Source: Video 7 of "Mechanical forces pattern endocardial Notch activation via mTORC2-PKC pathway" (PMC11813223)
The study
The authors alter heartbeat and blood flow in mouse embryos around E9.5, with drugs or genetically, and examine Notch signalling and endocardial cushion development.

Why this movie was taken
It accompanies a genetic alternative to drug treatment, deletion of Tnnt2 (cardiac troponin T) in embryonic heart muscle. Two E9.5 littermates from a Tnnt2-cre; Tnnt2 flox/+ x Tnnt2 flox/flox cross were imaged in utero in a sedated dam; one was later genotyped Tnnt2 flox/flox (no Cre), the other Tnnt2-cre; Tnnt2 flox/flox. Grey is the ultrasound echo; red and blue inside the yellow box are colour Doppler, showing motion in opposite directions along the beam (scale ±36.1 mm/s). Right scale: depth in mm. The bottom traces appear to be the dam's ECG (green) and breathing (yellow). Playback is marked 1/8X, with a counter out of 96 frames; real time per frame is not given. No label shows which embryo has which genotype or where each lies.

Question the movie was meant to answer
What heart motion and Doppler flow signal, if any, can be seen in each of the two embryos, and how do they compare?

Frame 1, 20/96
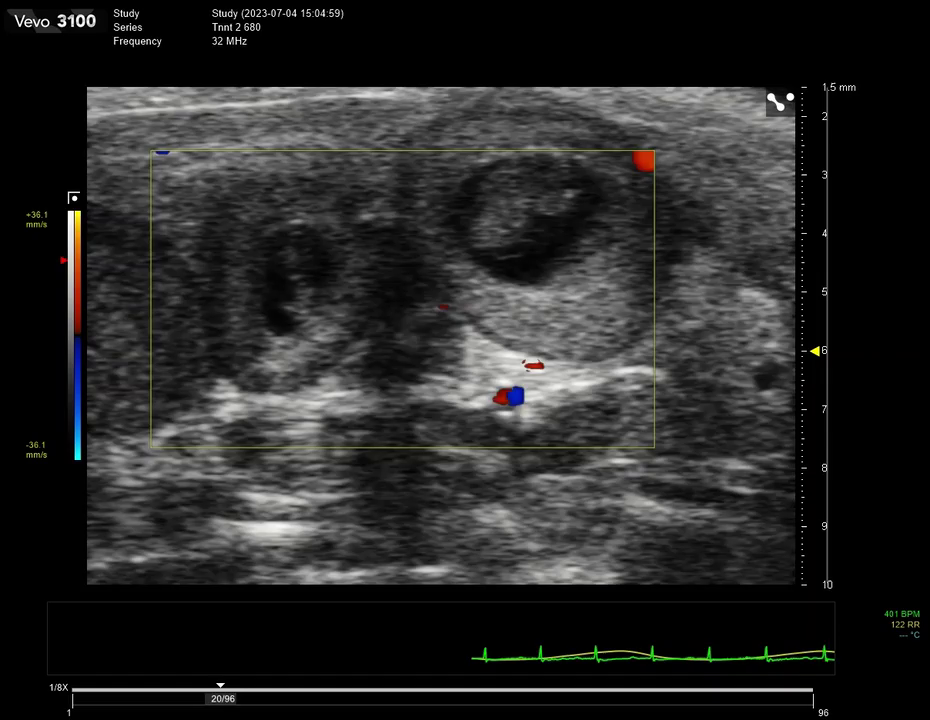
Two littermate conceptuses lie side by side in the sedated dam's uterus, each apparently an echo-poor, fluid-filled cavity set in decidual and placental tissue. In the shallower, larger cavity, echogenic tissue that is probably the embryo and its membranes stands out against the fluid; its neighbour is less clearly outlined.

At E9.5 the mouse heart is normally a looped, beating tube. Cardiac troponin T anchors the troponin complex to tropomyosin, letting calcium switch on actin-myosin contraction in heart muscle. The resulting beat drives blood past the endocardium, exposing it to shear and stretch, possible inputs to Notch signalling and cushion formation. Deleting Tnnt2 in heart muscle should remove this pump without a drug reaching the dam, so the test is whether one embryo lacks wall motion and flow that its littermate has.

At this instant, neither cavity contains a Doppler signal. The signals lie outside them: a paired, opposite-direction signal and a smaller one in tissue deep to the larger cavity, a speck between the sites, and patches at the box edge. These are probably maternal vessels or tissue motion. The dam's heart is beating (401 BPM). One frame cannot distinguish a stopped embryonic heart from one between beats, or from flow too slow or too perpendicular to the beam to register, so neither genotype can be assigned yet.

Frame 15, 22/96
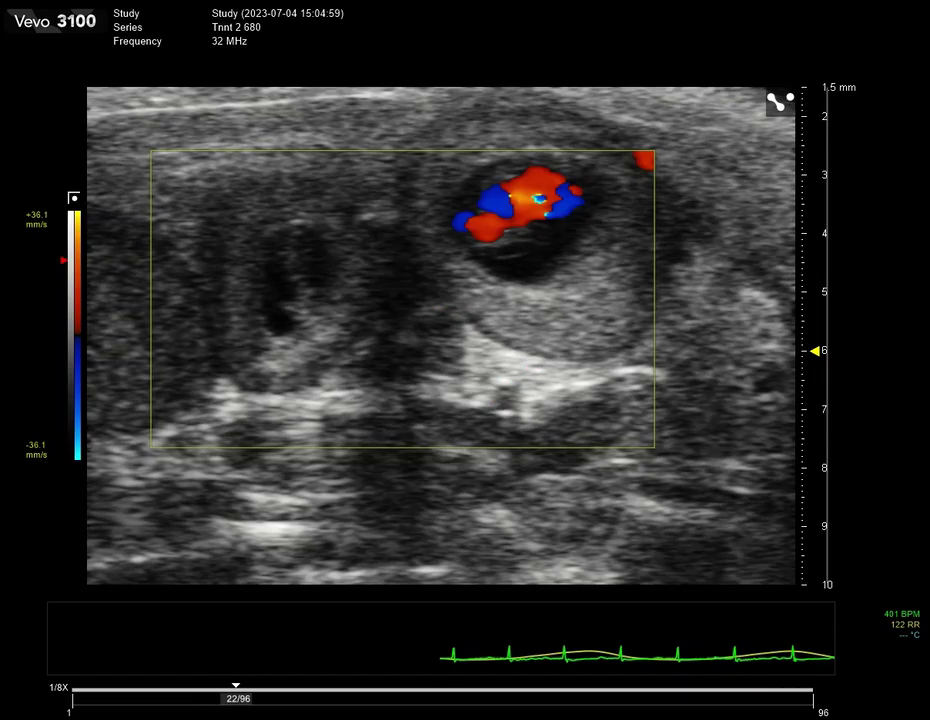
The embryo in the shallower cavity is probably starting a heartbeat, so its silence in the last frame now looks like a pause between beats. Doppler signal first arises as an adjoining pair of opposite directions in the embryonic tissue, then spreads by the current frame into several alternating domains. Blood turning through the looped heart and nearby vessels could produce this pattern, though moving heart wall may contribute. Small wrapped spots at its centre suggest velocities beyond the ±36.1 mm/s limit.

The maternal ECG advances only about half a beat, roughly 80 ms, fast enough for the onset of contraction. Maternal breathing is a poor explanation, because the surrounding tissue hardly shifts and the deep signals fade as this one grows.

The neighbouring embryo shows no signal. The active embryo is thus the likelier Cre-negative littermate, but one pulse shows neither rhythm nor that the neighbour's heart is stopped.

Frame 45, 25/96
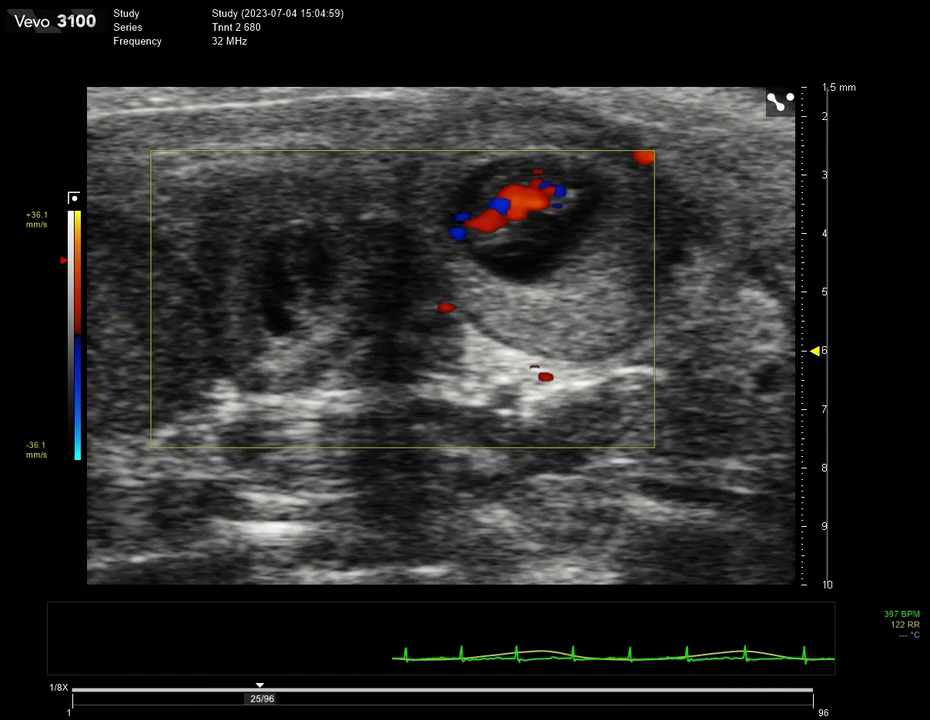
The active embryo's probable heartbeat passes its peak and winds down. The signal first spreads a little farther toward the embryo's deeper end, reaching its greatest extent while small wrapped spots remain. Velocities then fall, as the wrapped spots vanish while most of the alternating domains persist. Only after that does the signal shrink sharply, to a narrow band with small flecks at its ends. The domains keep roughly the same places as they fade, as expected if blood follows a fixed looped path while contraction weakens, though wall motion could still contribute.

The maternal ECG advances about 125 ms, so the whole pulse has lasted roughly 165 ms so far, plausible for one contraction of an E9.5 heart. Signals deep to the cavity return briefly about one maternal beat after their first appearance, then mostly fade. That timing supports maternal vessels, whereas the embryo's signal spans most of a maternal beat and so probably has its own pacing.

The neighbouring embryo remains without Doppler signal or obvious wall motion. A second pulse is still needed to show rhythm.

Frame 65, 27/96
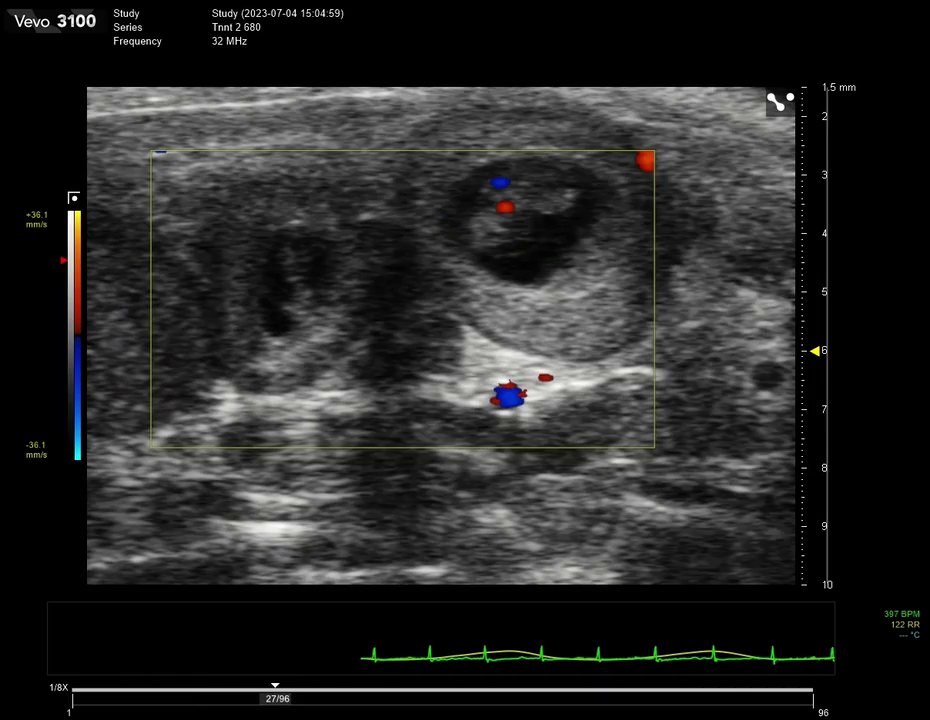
The active embryo's heart has probably finished contracting and is entering relaxation, so blood slows until little of it registers. The opposite-direction flecks at the ends of the band drop out first. The central domains then shrink, leaving by the current frame only two small separate spots of opposite direction. The shallower spot lies outside the former band, so it could be early refilling, wall recoil or noise; nothing here decides between them.

The maternal ECG advances about half a beat, roughly 80 ms. That makes the whole pulse about 250 ms, clearly longer than one maternal beat (about 150 ms), and supports the embryo's own slower pacing. By contrast, the patch deep to the cavity flares again as a new maternal R wave appears, about two maternal beats after the first note, as expected for a maternal vessel.

The neighbouring embryo has stayed without Doppler signal throughout this pulse, which its own phase or beam angle could still explain.

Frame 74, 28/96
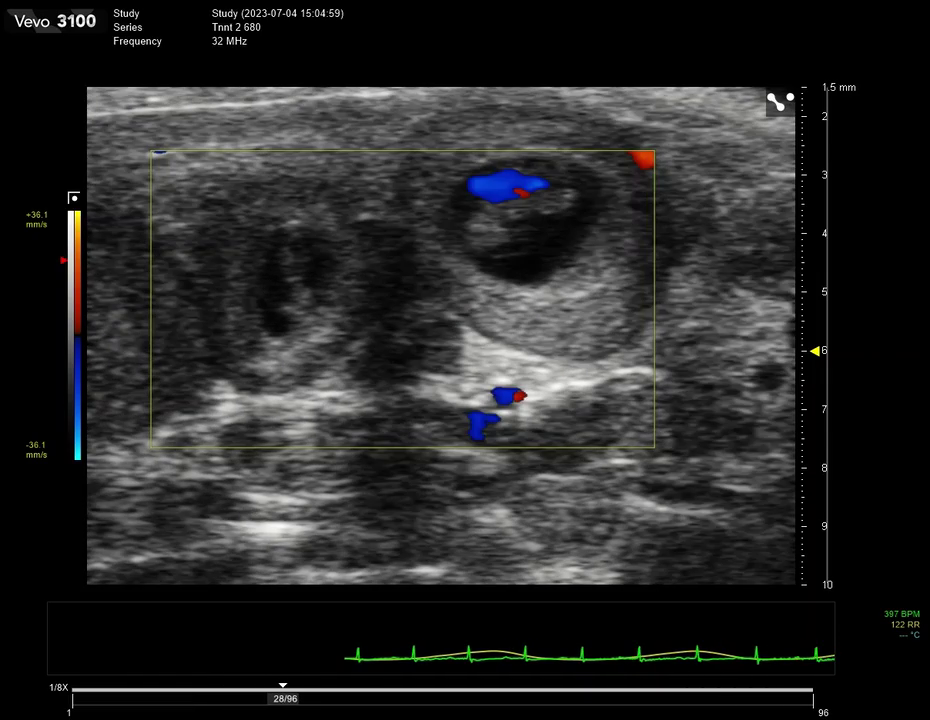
The active embryo's heart has moved quickly into a new phase of motion, so the small shallow spot was probably its beginning rather than noise. That spot has expanded about tenfold into a broad domain at the embryo's shallow margin, almost all in one direction, while only a trace of the opposite direction remains at its edge. The maternal ECG advances just over a quarter of a beat, roughly 40 ms.

Blood refilling the relaxed heart, perhaps pushed by atrial contraction, could produce this; wall recoil remains possible. Part of the domain covers tissue that carried the opposite direction during contraction, so motion there has turned round. The last pulse instead began as an adjoining opposite-direction pair, so this looks less like a repeat of it, though an early second beat, about 300 ms after the first, is not excluded.

The maternal breathing trace is rising. The neighbouring conceptus has slid sideways by roughly 60 µm since the last pulse began to fade, probably carried by that breath, and a new patch has appeared in tissue deep to the active cavity. Breathing is therefore moving tissue, but the neighbour's slide produces no Doppler signal in its cavity, and no flow appears there.

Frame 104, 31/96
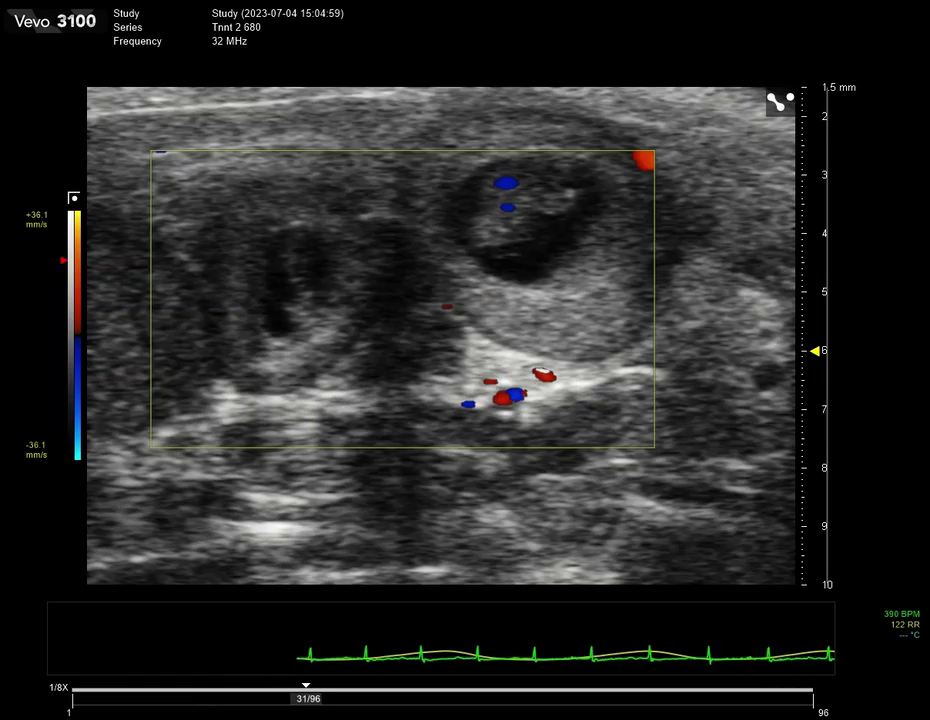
The active embryo's second phase of motion eases within about one counter step, leaving its heart in a probable lull rather than at rest. The broad shallow domain shrinks sharply, then gives way to two small spots sharing the same direction, and both persist into the current frame. Slow motion therefore continues. No alternating domains develop, so this looks like the first part of filling, perhaps passive, or wall recoil; an early second full contraction now seems less likely.

The maternal ECG advances about 0.8 beat, roughly 125 ms. About 400 ms have therefore passed since the first pulse began without a clear repeat, implying a rate below about 150 per minute if those pulses are the beats.

The deep signals mostly vanish, then return in both directions with a new maternal R wave, one beat after their last flare. This again favours maternal vessels, although the maternal breath reaches its crest in this interval and tissue motion may add to them. The neighbouring conceptus slides sideways with that breath and snaps back by its crest, yet shows no Doppler signal, so this shift is breathing rather than a heartbeat.

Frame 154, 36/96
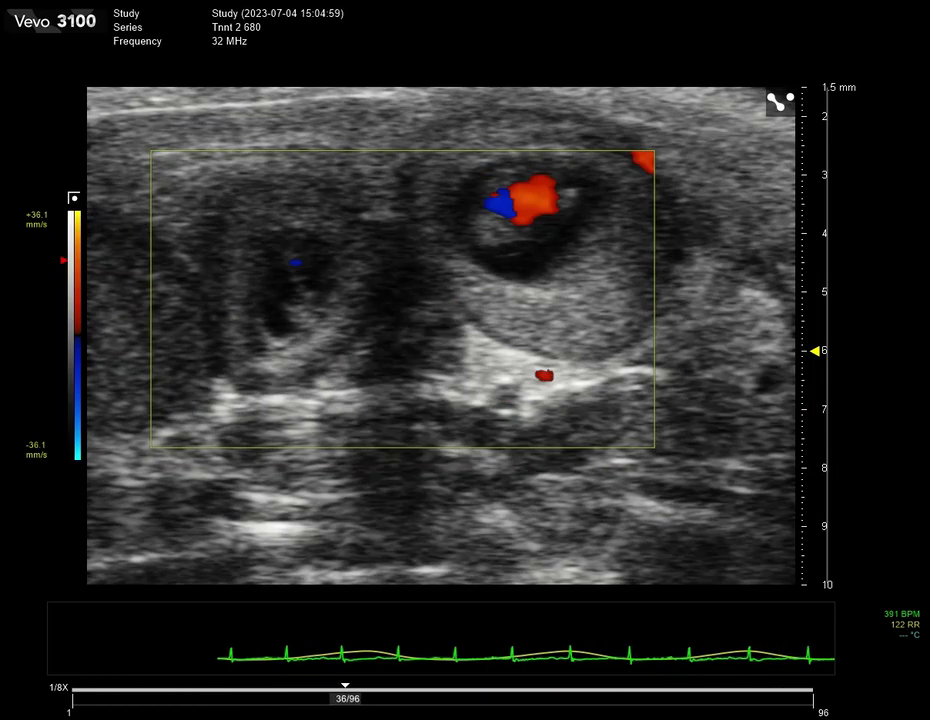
The active embryo's heart has probably begun its second full beat. An adjoining opposite-direction pair reappears in the embryonic tissue, much as the first pulse began, with no wrapped velocities yet. The pulses start about 15 counter steps apart, a little over 600 ms by the maternal ECG, suggesting roughly 100 beats per minute against the dam's 391, although one interval cannot establish rhythm.

Before this beat, the one-direction shallow signal regrew from its lull and briefly sped up, then vanished, leaving only about 80 ms of silence. This is probably a second stage of filling, perhaps atrial contraction topping up the ventricle. It overlaps a maternal breath, but its direction did not reverse as the breath fell, which weakens simple tissue displacement. The new pulse starts after that breath has ended, supporting embryonic pacing.

The neighbouring cavity shows its first signal, a faint speck appearing just before this pulse and still present in it. It is too small to tell from noise or transmitted motion, and nothing comparable to a beat is visible there.

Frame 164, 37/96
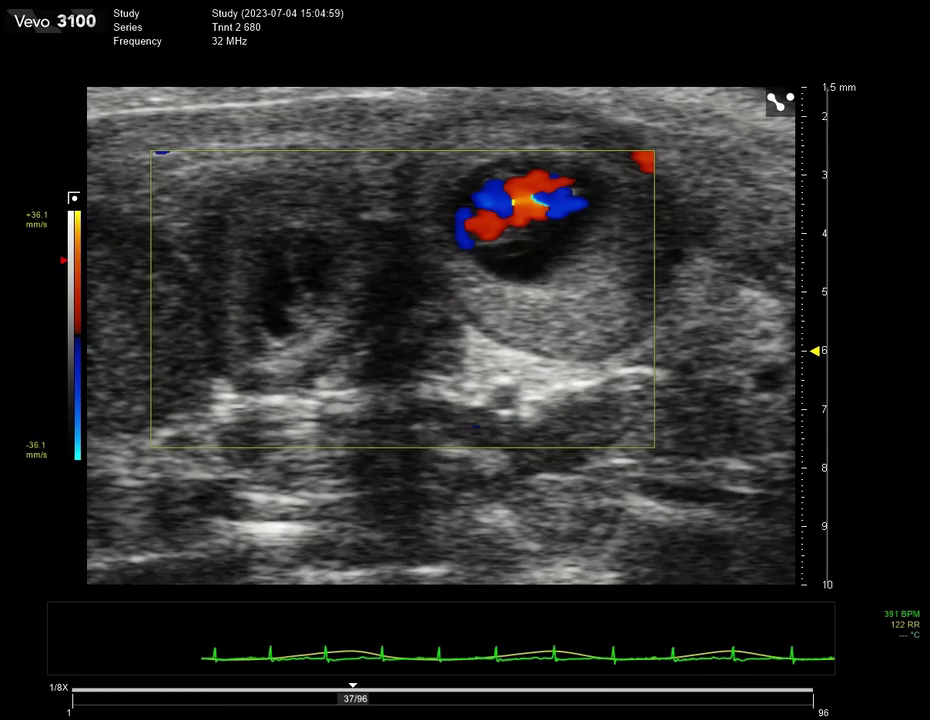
The active embryo's heart has gone into full contraction, confirming that the first pulse was part of a repeating beat. Within about 45 ms by the maternal ECG (just over a quarter of a beat), the starting pair spreads along the embryonic tissue into several alternating domains, with wrapped spots at the centre again suggesting velocities near or beyond the ±36.1 mm/s limit. This is the same sequence as the first pulse, in much the same place, as expected if working troponin lets each calcium rise trigger contraction and drive blood along a fixed, looped path, with some wall motion probably included.

The dam's breathing trace is flat and the deep signal disappears as the embryo's spreads, so neither maternal breathing nor maternal pulse readily explains it.

The neighbouring embryo loses its faint speck just as its littermate's velocities rise, so noise is now likelier than a weak heartbeat. Two beats in one embryo against none visible in the other strengthen the likely genotype assignment without proving it.

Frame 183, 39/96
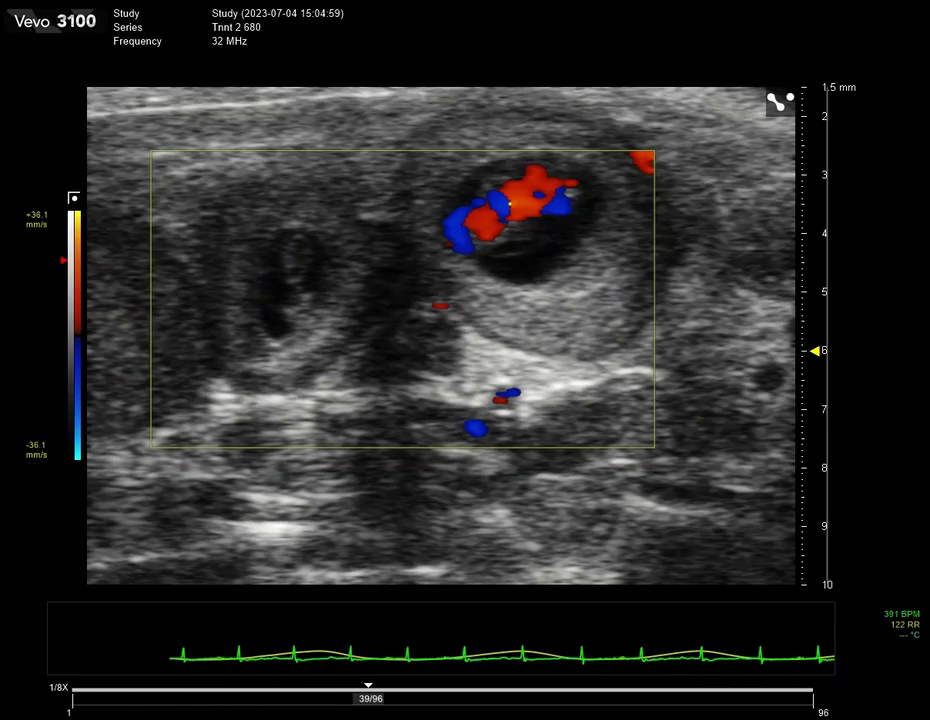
The active embryo's heart is probably just past peak ejection: its fastest velocities fall while flow remains widespread. The wrapped spots go first, one vanishing and the other dwindling to a speck, and the domains beside the centre shrink. Meanwhile the domain at the embryo's deeper end broadens outward, so motion is outlasting the peak there. This could be blood still running onward through the outflow or a connected vessel, or later-contracting wall; the plane does not identify which.

The maternal ECG advances just over half a beat, roughly 85 ms. The first pulse also lost its fastest velocities before its extent, so the two beats share a course.

The deep signals return as a new maternal R wave appears, again favouring maternal vessels, although the breathing trace may be starting to rise. A speck between the cavities appears with them and could be vascular or noise. The neighbouring cavity still shows no Doppler signal or evident beat, even while its littermate ejects.

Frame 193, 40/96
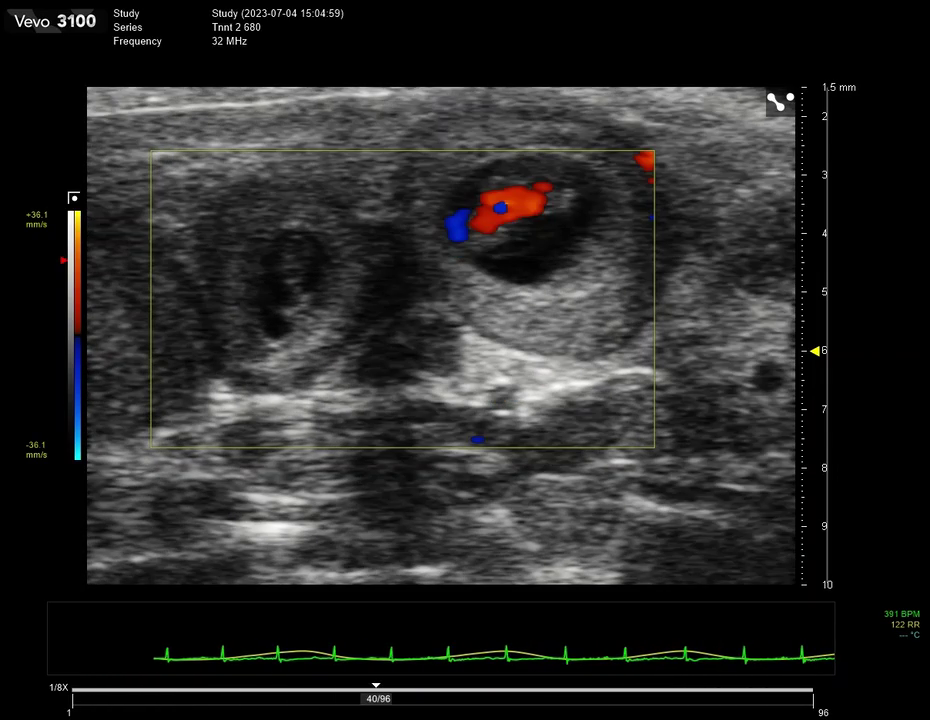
The active embryo's heart is probably in late contraction, with its ejection weakening. Motion retreats from the embryo's edges toward a central band within about 45 ms (just over a quarter of a maternal beat). The opposite-direction domain at the shallow end disappears, the central one dwindles to a spot, and the deeper-end domain shrinks but persists. Flow or wall motion there thus outlasts that at the shallow end only briefly. The centre still moves fairly fast, as expected if blood keeps moving through the main channel while slower side regions fall below detection.

About 175 ms after this pulse began, it is collapsing to a band with flecks at its ends much as the first did, supporting a repeatable contraction.

The deep signals and the speck between cavities almost vanish half a beat after the maternal R wave, even as the breathing trace starts to rise, again favouring maternal pulsation. The neighbouring embryo still shows no signal.

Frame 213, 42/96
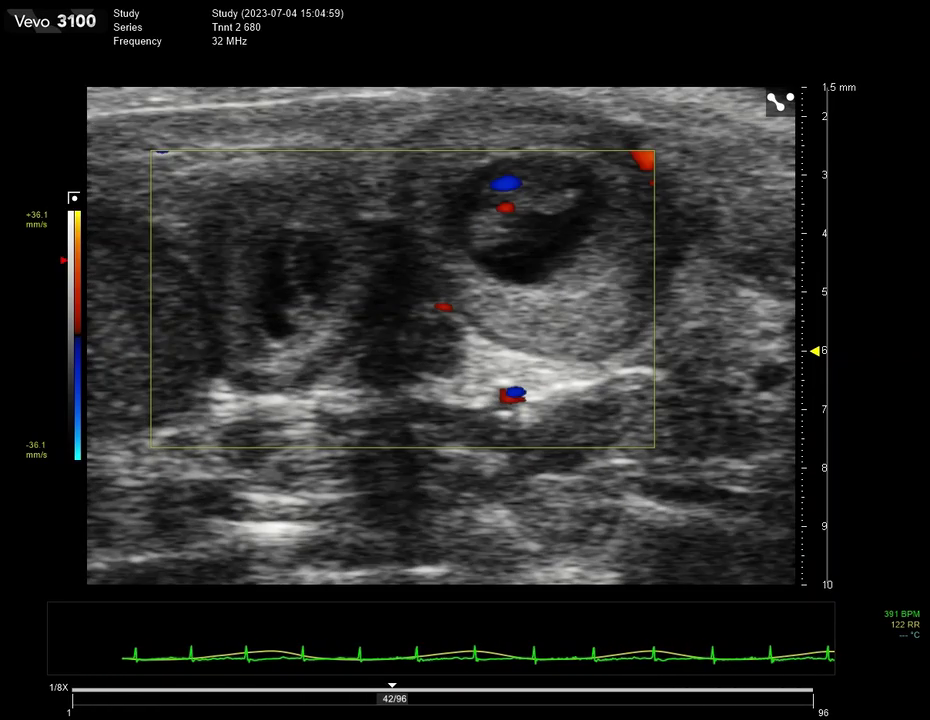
The active embryo's heart has probably ended its second contraction and passed into relaxation. The opposite-direction domain at the deeper end and the small central spot of that direction disappear first, then the band breaks into same-direction patches, one of them small and at the embryo's shallow margin. Within the next counter step only a small central spot is left, and the shallow patch is replaced by a spot of opposite direction at the same site. Motion there has therefore reversed.

The maternal ECG advances just over half a beat, roughly 85 ms, putting the transition about 250 ms after onset. The first beat reached the same pairing at about 250 ms, so the shallow motion probably belongs to the embryonic cycle, as early refilling or wall recoil. The maternal breath is at its crest here, whereas the first switch came as a breath was rising, which makes breathing an unlikely trigger.

The deep signals and the speck between cavities return with a new R wave, making a maternal vessel likelier than noise for that speck. The neighbouring conceptus slides back sideways with the breath; a transient speck beside it vanishes, and it shows no comparable beat.

